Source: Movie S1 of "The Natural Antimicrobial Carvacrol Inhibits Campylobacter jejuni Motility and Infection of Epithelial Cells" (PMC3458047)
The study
The authors grow C. jejuni, a foodborne pathogen with polar flagella, with or without carvacrol (the main constituent of oregano oil) at concentrations chosen to be too low to stop growth, and test growth, flagella, motility, ATP levels and invasion of cultured human epithelial cells.

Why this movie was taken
It is the untreated condition of a pair; its partner shows bacteria with 0.2 mM carvacrol. Strain 108 (no mutation or label mentioned), grown in Heart Infusion broth without carvacrol. Single panel, greyscale transmitted light, no fluorescent marker; the small dark rods are the bacteria. The methods describe phase contrast at 1000x magnification, observation for 1 min and an Olympus DP25 camera; the text also mentions dark-field. Frame interval, playback speed and scale bar are not given. A hand-shaped cursor in the first frame appears to be a screen-recording artefact.

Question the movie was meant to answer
What movement, if any, do the bacteria show in broth without carvacrol: travelling and tumbling, or only vibrating in place, and in what share of the cells?

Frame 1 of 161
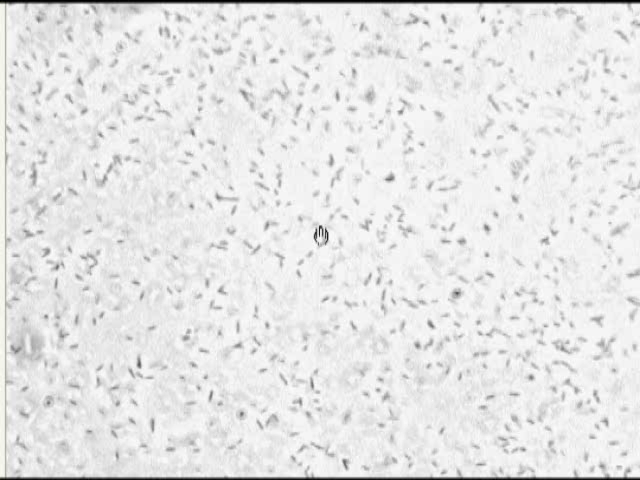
Campylobacter jejuni is a slender, slightly curved rod that swims with a flagellum at one or both poles. In other work, each flagellum is a filament of FlaA and FlaB turned by a rotary motor that draws on the ion gradient across the inner membrane. The motor pushes the helical cell forward like a corkscrew, and changes in rotation, steered by chemotaxis proteins, reorient it. In the host this drives the cell through mucus and helps it invade the epithelium. The experiment asks whether carvacrol, at doses that still permit growth, disturbs this machinery. These untreated strain 108 cells set the baseline.

The culture here is a dense suspension of several hundred short rods, mostly single and pointing in all directions, with no large clumps. A few cells lie end to end or in V-shaped pairs, which could be recent divisions or chance contacts. Rod shape predominates over the round coccoid form known from ageing or stressed cultures, so the population is probably in good condition. Fainter, blurred cells probably lie above or below the focal plane, leaving room to swim in depth. The flagella are too thin to resolve, so their work must be inferred from displacement: a working motor should carry cells along paths with turns, whereas Brownian motion would only jiggle them in place. One frame cannot yet separate these.

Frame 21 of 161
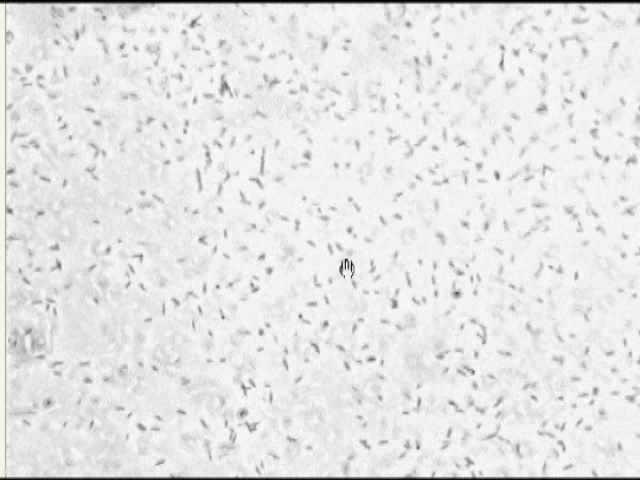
The untreated cells are travelling, which points to working flagellar motors in most of the population. Two movements add up. The whole suspension drifts slowly up and left, by roughly two thirds of a body length per step and faster toward the upper right, so the liquid is probably flowing. On top of this, each short rod shifts along its own long axis by up to about one and a half body lengths per step, with sideways movement of less than about a third of one. Flow would carry every heading alike, and Brownian motion would leave rods jiggling near the drifting point; displacement sorted by each cell's own axis is what polar flagella would produce. Of the rods that can be matched, about four in five move this way by more than a third of a body length.

The rods still point in all directions and stay dispersed, with no sign of collective alignment or clumping. Speed is unknown without a time scale. The end-to-end and V-shaped pairs noted earlier have not kept their places, so chance encounters now seem likelier than recent divisions. Two bodies about three rods long can be followed, so they are real elongated cells or joined daughters. One goes with the drift; the other lags far behind it, which suggests some thrust of its own.

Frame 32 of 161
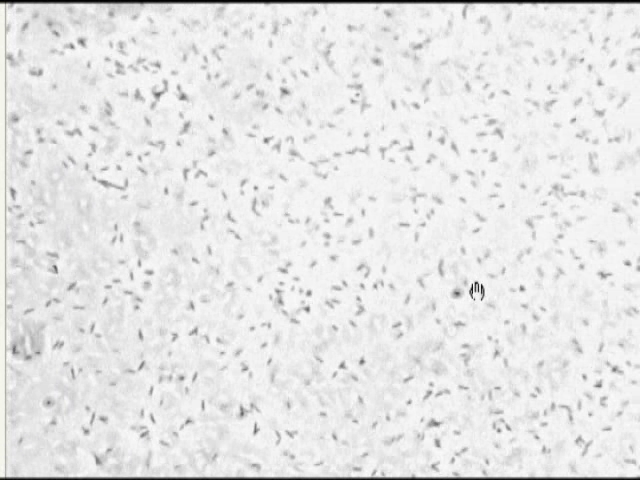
The short rods keep swimming vigorously, each along its own axis, so their motors probably continue to work without a visible lapse. They do so inside the shared drift, which roughly doubles in pace midway. One of the long cells, about three times the usual length, shows its effect: it shifts slowly at first and then faster, as the drift speeds up, and turns from steep to nearly level. Carriage and rotation by the current explain that late acceleration better than a change in its motors. The second long cell moves off the same way for a short time before it is lost, perhaps by tilting or leaving focus.

The long cell is probably an undivided filament or daughters still joined; in other work about one wild-type C. jejuni cell in twenty exceeds 2 µm (PMC3228812). The fixed specks recur in the same pattern in the partner movie, so they lie in the optics and cannot rule out flow of the liquid. Temporary clusters of short rods look like crossing paths, not stable aggregation.

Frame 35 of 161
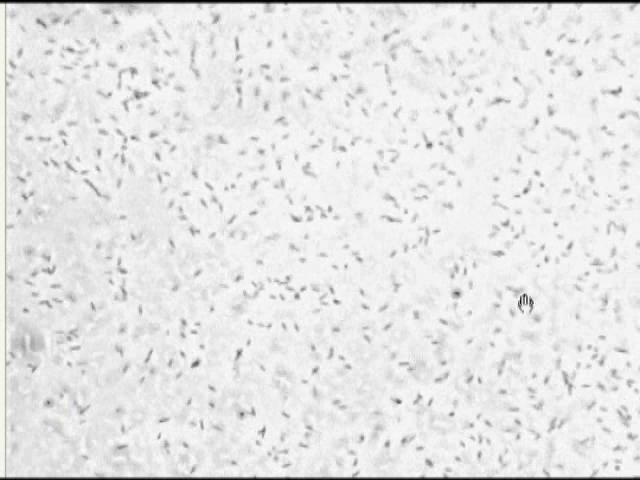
The short rods keep swimming freely along their own axes, so their motors probably show no lapse. The long cell again gives a readable track. It swings from nearly level back to a clear diagonal early on, then holds that angle while creeping sideways by less than its own length per step. This reverses its previous turn, and the movement is not along its long axis. Its pace and direction equal those of the drift shared by the whole field, so at present it is carried and rotated by the liquid, with little sign of thrust.

A dark, branched group of rods nearby may persist too, changing outline while shifting the same way. If it is the same group, the current is carrying both, and a few cells may be loosely attached. The short rods share this drift, but their extra displacement runs along each cell's own axis in every direction, which still favours active swimming.

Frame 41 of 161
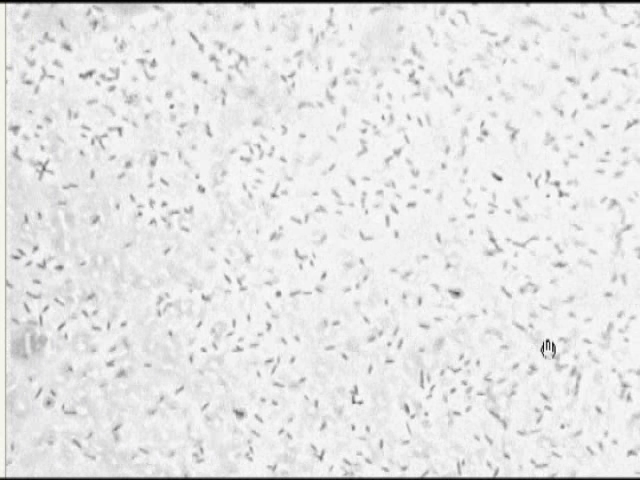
The short rods keep travelling along their own axes, so their motors probably still run. The one apparent standstill, midway, is a repeated video frame, because every cell, even the blurred ones, is identical, so it is not a motor pause.

The long cell continues its slow creep and then appears as a clear arc instead of a straight diagonal. Either a curved or helical body has rolled to show its bend, or joined daughters have flexed at their junction, or a second rod has come to lie against its end. An X-shaped figure then appears at its expected place, probably the same cell crossed by another rod. The long cell's displacement matches the drift of the whole field, and the dark branched group, if correctly matched, creeps in the same direction, so both are carried by a current that runs across the field.

One fixed speck looks elongated for several steps. Since it lies in the optics, no cell can be stuck to it; rods passing beneath it are enough to explain the change.

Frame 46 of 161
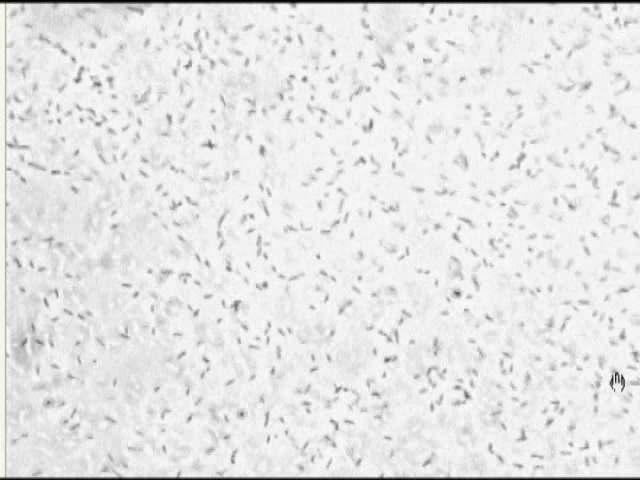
The short rods keep swimming along their own axes, so their motors are probably still driving them without a visible lapse. The one standstill, midway, is another repeated video frame, not a motor pause.

The X-shaped figure persists long enough to suggest real contact between two bodies: it creeps slowly outward, opens into a narrower fork, and may be the long, nearly level form now at the margin of the field. If so, it is probably the long cell with a second rod lying against or attached to it. It keeps the pace and direction of the drift shared by all cells, so it appears to be passively carried, while the free rods add their own travel to that drift.

The elongated speck becomes compact at once, then only briefly gains a side extension, as expected when rods swim past a mark in the optics. No lasting aggregation or alignment appears.

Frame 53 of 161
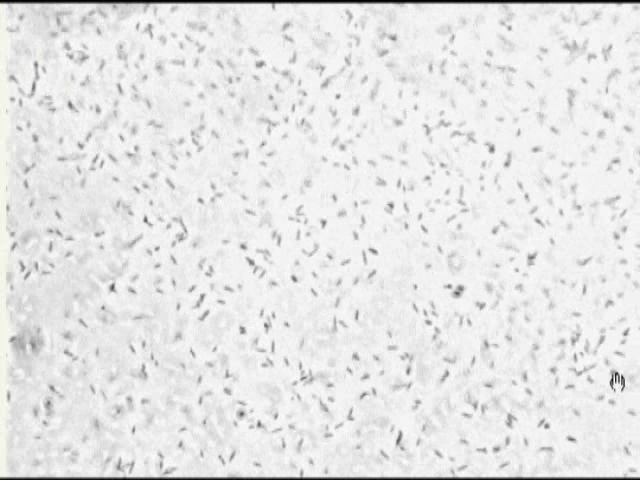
The short rods keep travelling freely along their own axes, so most motors are probably still working. The exception is a pair of nearly parallel short rods at the left margin. From early in the interval they keep the same place, spacing and angles through several genuine steps while the shared drift would have carried free cells away by several body lengths and other rods swim past. They are therefore the same two cells, and they are probably held at the glass: a cell with idle motors but no attachment would have drifted off. Their staying put also shows that the liquid moves over the slide, not the slide under the lens.

The long form at the margin leaves the field almost at once, ending that track. A compact dark group above it creeps with the drift in small steps and may become the elongated, kinked form now near the margin, which again suits loosely joined cells being carried, though the match is uncertain.

The fixed speck broadens, then shows several lobes, which is simple overlap by passing rods because the speck lies in the optics. Held cells are very few beside the hundreds that travel.

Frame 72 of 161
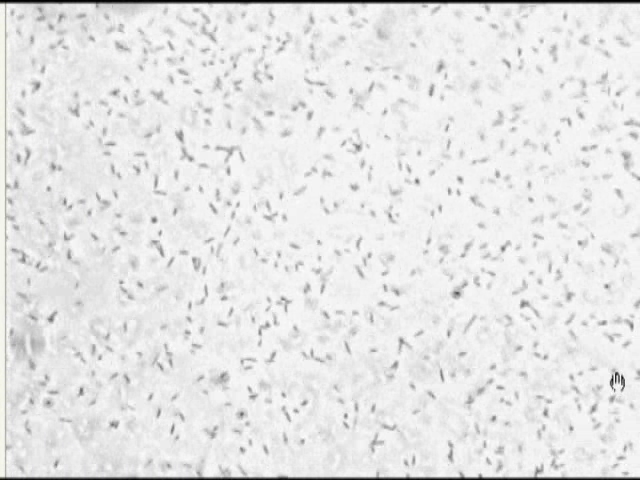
The short rods keep swimming throughout along their own axes, probably on continuously turning motors. The two nearly parallel rods at the left margin stay held for roughly the first quarter of the interval; one then tilts in place and the pair breaks up. Attachment to the glass was therefore temporary, and one cell probably pivoted on its contact before leaving, though it may simply have been displaced by rods crowding in.

The slowest bodies are again compact and dark. One inches toward the left margin in small, even steps early on, and a second, rounder one later takes similar steps. Both keep close to the shared drift, so they are probably clumps of loosely joined cells, rods seen end-on or rounded cells, carried by the current while the free rods scatter through it.

A long, kinked body appears midway, swings to the opposite diagonal while nearly in place, then may shift away from the drift. If it is one cell or a joined pair, that suggests some propulsion of its own, but rods lined up by chance could look the same. The fixed speck loses its lobes, then regains one, as rods pass beneath it.

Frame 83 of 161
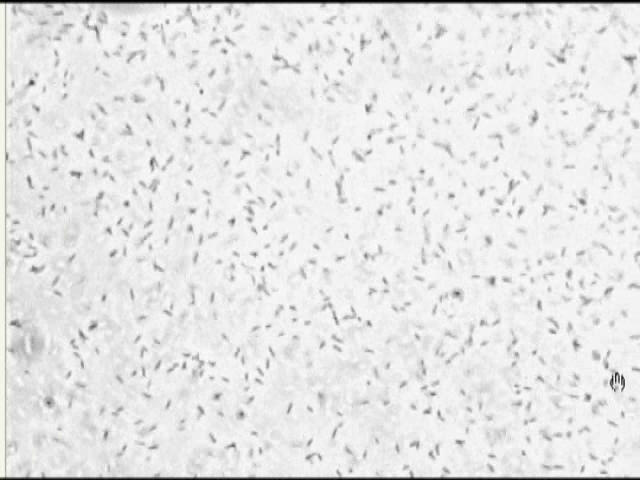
Two kinds of movement now separate more cleanly: most short rods still swim, probably on motors running without a visible lapse, while a few bodies are simply carried. All share a slow drift up and left; the free rods add to it a displacement along their own axes, which differs in direction from cell to cell.

A compact dark body, possibly a rounded cell, a rod seen end-on or a small clump, shows only the drift: it creeps toward the left margin in small, fairly even steps, covering almost exactly the distance that the surrounding liquid moves. A separate group of rods below it, blurred at first and then sharper, appears to cover almost the same distance in the same direction. Two unconnected bodies sharing the displacement of the whole field are better explained by passive transport than by their own flagella. The drift is faster toward the upper right than at the left, so it is flow of the liquid, not a uniform stage shift. The group's changing outline suggests loosely joined cells, perhaps tilting as they come into focus.

A long, dark form appears late near the compact body but is not followed long enough to tell a filament from crossing rods.

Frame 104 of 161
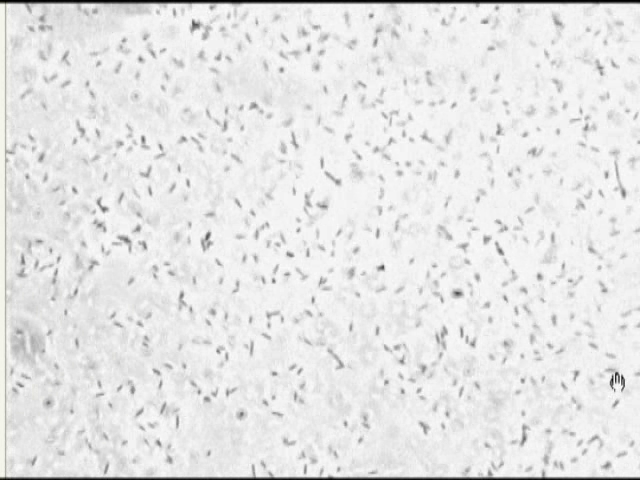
The short rods keep swimming with no loss of vigour: the distance they cover along their own axes in each step is as large as at the start, even though the shared drift of the liquid has fallen to less than half its early pace. Their travel therefore does not come from the current. In other work, C. jejuni in the oxygen-depleted middle of a closed chamber swam at about half the speed of cells near air, which the authors ascribe to a weaker proton motive force (PMC7332011). Nothing of that kind appears here, so the energy supply probably still holds.

The slow minority remains. Late in the interval, a dark cluster seems to creep a short way while changing outline, as loosely joined cells would. A long diagonal body shifts by a similar small amount but on a slightly different heading, so rotation or propulsion of its own may add to the drift. Near the right margin, a slender, gently curved body four to five rods long is now clear, probably an undivided filament or joined daughters. Such forms stay rare among mostly short single rods.

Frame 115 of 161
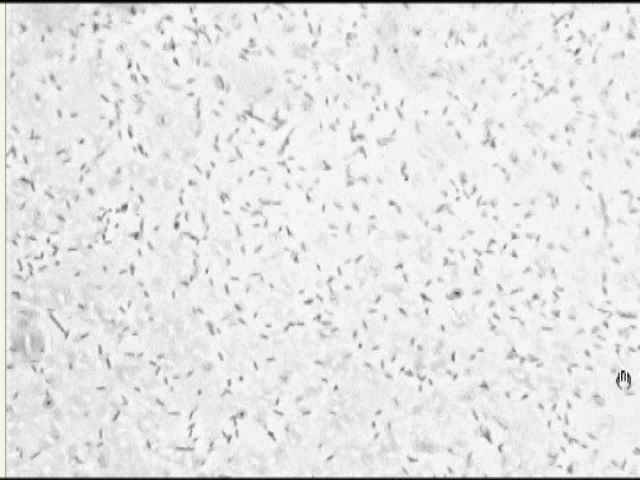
The short rods keep swimming along their own axes, probably with motors still running, with no sign of slowing or clumping. Both long bodies now prove to swim as well. The diagonal one advances up and left, along its own axis, by well over twice its length, about three times what the shared drift would give, with larger steps late on. The slender one near the right margin keeps its steep angle while moving down and slightly left, although the liquid around it drifts up and left. Relative to the liquid it has travelled by more than its own length, down along its own axis.

Opposite headings, each lined up with the body that follows it, are hard to explain by flow and point to flagellar thrust on both. They move more slowly than the short rods relative to body length, probably because a long body has more drag and perhaps only a few polar flagella.

A second rod seems to meet the diagonal body's trailing end late, making a bent outline; contact and simple overlap cannot be separated.

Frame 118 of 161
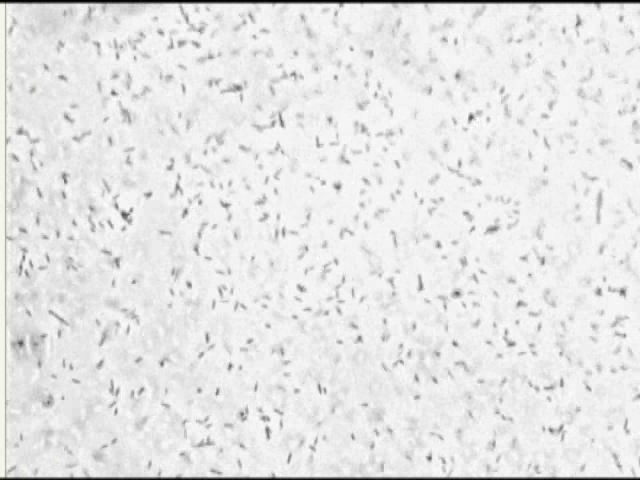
The free short rods keep swimming along their own axes, so their motors probably still run, while the shared drift turns more steeply upward. The diagonal long body keeps advancing by well under its length per step, develops a hooked leading end, then probably swings nearly level with a dark knot at one end. It could be a bent filament, joined daughters or a crossing rod. The bent outline at its trailing end comes apart at once, so that was brief contact or overlap.

A second elongated rod behind it moves the same general way while turning progressively from one slant through upright to the other; part of this is drift. Yet another long rod near the left margin stays almost in place, only tilting, and the slender right-hand one barely shifts as it straightens upright. In liquid that carries everything up and left, a free body can hold its place only by swimming against the drift. The right-hand body had just been doing so along its axis; attachment to the glass is the alternative for either. A dark clump also lingers while changing outline, which suits loosely joined cells held at the glass.

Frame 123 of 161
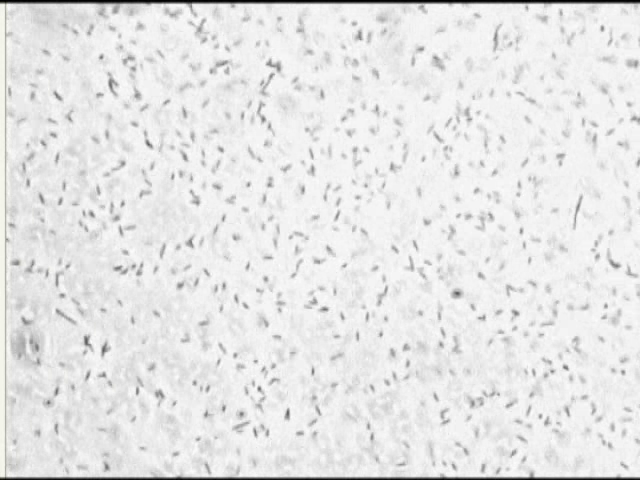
The free short rods keep swimming along their own axes (the first step is a repeated video frame), so their motors probably still run. One nearly level short rod can be followed: it barely moves at first, then slides leftward along its own axis by about three lengths in even steps, ending beside the lingering dark clump. That is several times the drift and is probably a swimming run after a short pause. The clump stays nearly in place against the drift, then looks looser and fainter at the end; loosely held cells may be parting or leaving focus.

The hooked long body moves up and left little more than the liquid does, so it is mostly carried. The rod behind it climbs about twice as far as the drift, roughly along its steep axis, so it adds some propulsion, and it ends against another dark knot. The slender right-hand body creeps left and tilts without rising, and the long rod near the left margin edges slightly right. Relative to the liquid, each of these two is moving down along its own axis, in different directions, so both are probably swimming and neither is firmly held at the glass.

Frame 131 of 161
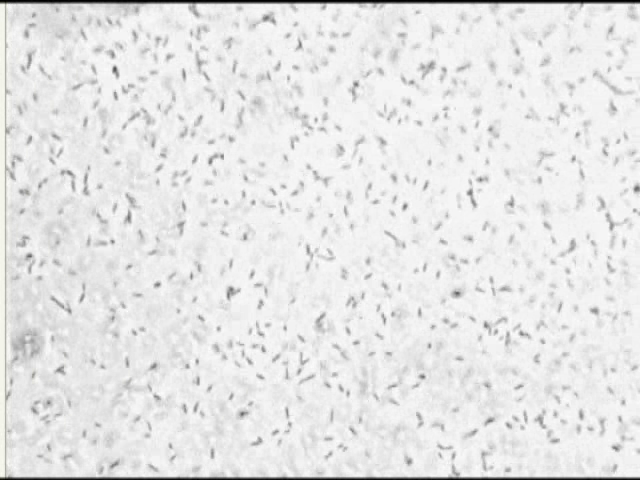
The free short rods keep swimming along their own axes, with no shared heading beyond the slow drift, so their motors probably still run. The follower with the dark knot climbs steadily by well over its own length while swinging from steep to nearly level. A large part of that climb is the upward drift; the rest may be propulsion left over from when it pointed that way, or a faster layer of liquid, and the two cannot be separated.

The slender right-hand body creeps left in small, even steps at a steep tilt. It hardly rises although the surrounding liquid does, so it is still pushing downward, partly along its axis, while being carried left. It is then lost, perhaps out of focus; the blurred, curved filament appearing late at the upper right is too far away to be a safe match.

The long rod near the left margin edges right, against the drift and along its axis, then stops and slides back up and left. The return is so far little more than the drift, so the rod has at least ceased to push forward. With a flagellum at each pole, as is typical of C. jejuni, it could reverse without turning round.

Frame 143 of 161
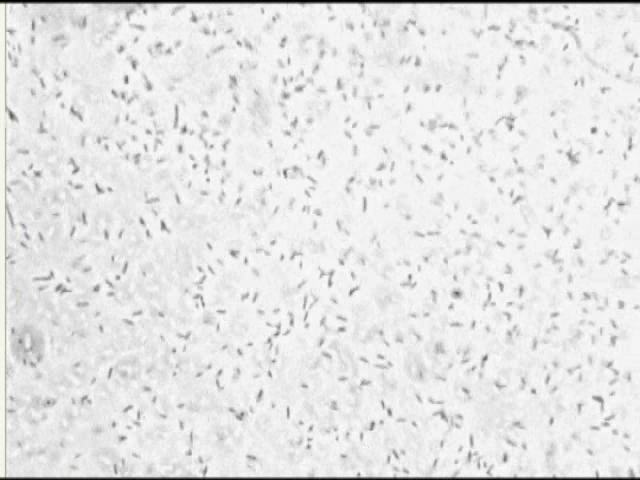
The free short rods keep swimming along their own axes in all directions, so their motors probably still run. Three long bodies again move slowly enough to follow, and two of them swim. The one near the left margin steepens and travels up and left to the edge of the field, along its axis and well beyond the drift. It earlier pushed the opposite way along the same axis, so it has reversed without turning round, as a cell with a flagellum at each pole can. A second, above centre-left, straightens upright and slides downward in small steps, lengthwise and straight against the upward drift. Flow cannot carry a body against itself, so flagellar propulsion is the likelier cause.

The blurred filament at the upper right creeps up and left, mostly with the drift, then appears as a curved thread many short rods long. Such a rapid extension cannot be growth; more of it has probably come into focus, or another filament lies alongside. It may be a cell that elongated without dividing, or a chain of joined daughters.

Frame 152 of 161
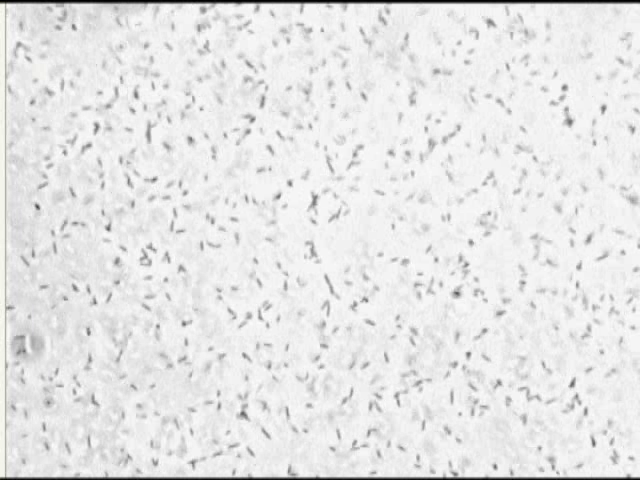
The free short rods keep swimming along their own axes in all directions, so their motors probably still run.

The upright long body above centre-left still swims. It appears to creep mostly leftward and only slightly down, but the leftward part is largely the shared drift, and the liquid there also moves up. Relative to the liquid the body has gone down along its own axis by more than its length. Near the centre, another long body appears partway through and turns from one slant through a bent, upright shape to the opposite slant, shifting only slightly. It may be a flexible filament or joined daughters rotated by the flow, with little sign of effective thrust.

At the upper right, a compact dark body, perhaps a small clump, climbs steadily, mostly as the drift would carry it, and a rounder dark body beside it follows the drift too. Low in the field, four rods enter in file, evenly spaced end to end, and advance up and right along their common line against the leftward drift. They may be daughters still joined after division, or separate cells swimming in line. The curved thread nearer the top is soon lost, probably out of focus.

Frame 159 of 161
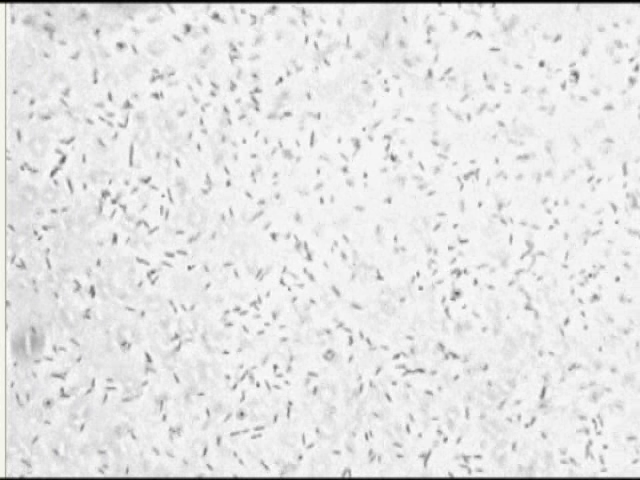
The free short rods still travel along their own axes right up to this near-final view (one repeated video frame aside), covering as much ground per step as at the start, so their motors probably still run. The upright long body above centre-left keeps swimming: it moves down and left by about one and a half of its lengths while the liquid moves up and left, so most of its progress is along its own axis. The long body near the centre keeps its diagonal and shifts up and left, as the drift and perhaps a little thrust would take it.

The compact dark body at the upper right continues to climb but now drifts slightly right, across the current, away from a smaller, rounder dark companion that goes with the current. They are therefore probably not joined, and the first is probably propelled in part.

The file of four rods low in the field advances up and right along its own line, against the drift, at a pace close to that of single swimmers. Three keep their spacing throughout, while the leading rod bends out of line and falls in alongside. That suits a chain of joined daughters losing one member, although cells swimming in file could look the same.

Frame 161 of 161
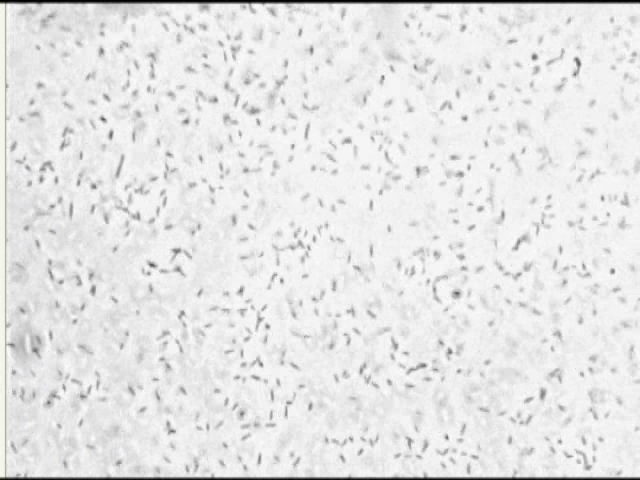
The free short rods are still swimming at the end, probably on motors that kept running throughout: at both steps about four in five of those that can be matched move along their own axis by more than a third of a body length beyond the slow shared drift.

The upright long body above centre-left tilts at the first step, then slides down and left along its axis, still against the upward drift, which supports weak propulsion over carriage. The climbing compact body at the upper right opens into a curved hook, probably a bent filament or joined cells previously seen partly end-on, while its round companion keeps moving with the current.

Near the long body, a loose arc of short rods roughly keeps its shape over one step. If these are the same cells, a few short rods are slow, as some are in every interval; only one step supports this. Untreated broth thus shows mainly directed travel along the cell axis and not vibration in place.

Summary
*C. jejuni* swims by turning polar flagella with rotary motors that, in other work, draw on the ion gradient across the inner membrane. Neither flagella nor energy supply is visible here, so motor activity is inferred from displacement. At frame 1 the untreated culture is a dense suspension of mostly single short rods, with over 400 detected per frame. Two movements add up throughout. A current carries everything up and left, by about two thirds of a body length per step early on, briefly faster around frames 24–30, and by about a third late. It is uneven across the field, and cells held at the glass (frames 48–58) do not follow it, so the liquid moves, not the stage. On top of it, most short rods shift along their own long axis by up to about one and a half body lengths per step, with little sideways movement. This axis-bound travel continues through frame 161 without weakening while the current declines. About every seventh frame is a repeat, and the other steps are of two unequal lengths.

Some slow bodies are simply carried, such as the long cell in frames 33–46 and a round dark body in frames 135–161. Others swim lengthwise against or across the current: the slender body (104–128), the upright one (139–161), and a long rod that reverses along its axis (115–141). Small clusters came and went, without lasting large-scale aggregation or alignment.

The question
The movie answers most of it. Untreated cells travel; they do not merely vibrate in place. Of the short rods that can be matched from one step to the next, about four in five move along their own axis by more than a third of a body length beyond the drift. Only about one in eight of all cells stays within that distance of where the drift alone would put it, and cells held at the glass are few. These are statistical estimates from a crowded field in which the fastest rods are often lost, so the travelling share could be higher. Runs are straight: a rod that moves one way nearly always continues that way at the next step, usually within 30 degrees. Reversals and sharp turns among short rods are too rare to detect, so obvious tumbling is not supported at this frame spacing; turns in rods that were lost, or within a step, would be missed. Speed is unknown without a scale or time. In the partner movie with 0.2 mM carvacrol, more than eight in ten cells stay within a third of a body length of the drift at each step, with no detectable travel along the axis, and many lie in clumps. The two frame intervals are not given, so only the kind of motion can be compared safely.

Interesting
First, a few cells are several times the usual length (frames 1–46, 104–128, 139–161), and some swim, more slowly for their size than the short rods. They could be undivided filaments or joined daughters. I am confident that they exist and that some propel themselves, unsure of their structure. Membrane, DNA and flagellar staining with high-speed tracking would test this.

Second, four rods travel in file along their common line (frames 148–160), and one then leaves. They may be a chain of daughters pushed by flagella at the outer poles, or separate cells swimming in line; confidence is moderate for the joint movement, low for attachment. Membrane staining during such a run would show whether the cells are still connected.

Third, swimming holds up to frame 161, although in other work *C. jejuni* swims at about half speed where oxygen is depleted (PMC7332011). Confidence is high that no large slowing occurred in this recording, low for the cause. Longer recordings in sealed and gas-permeable chambers, with speed, oxygen and membrane potential measured, would test it.

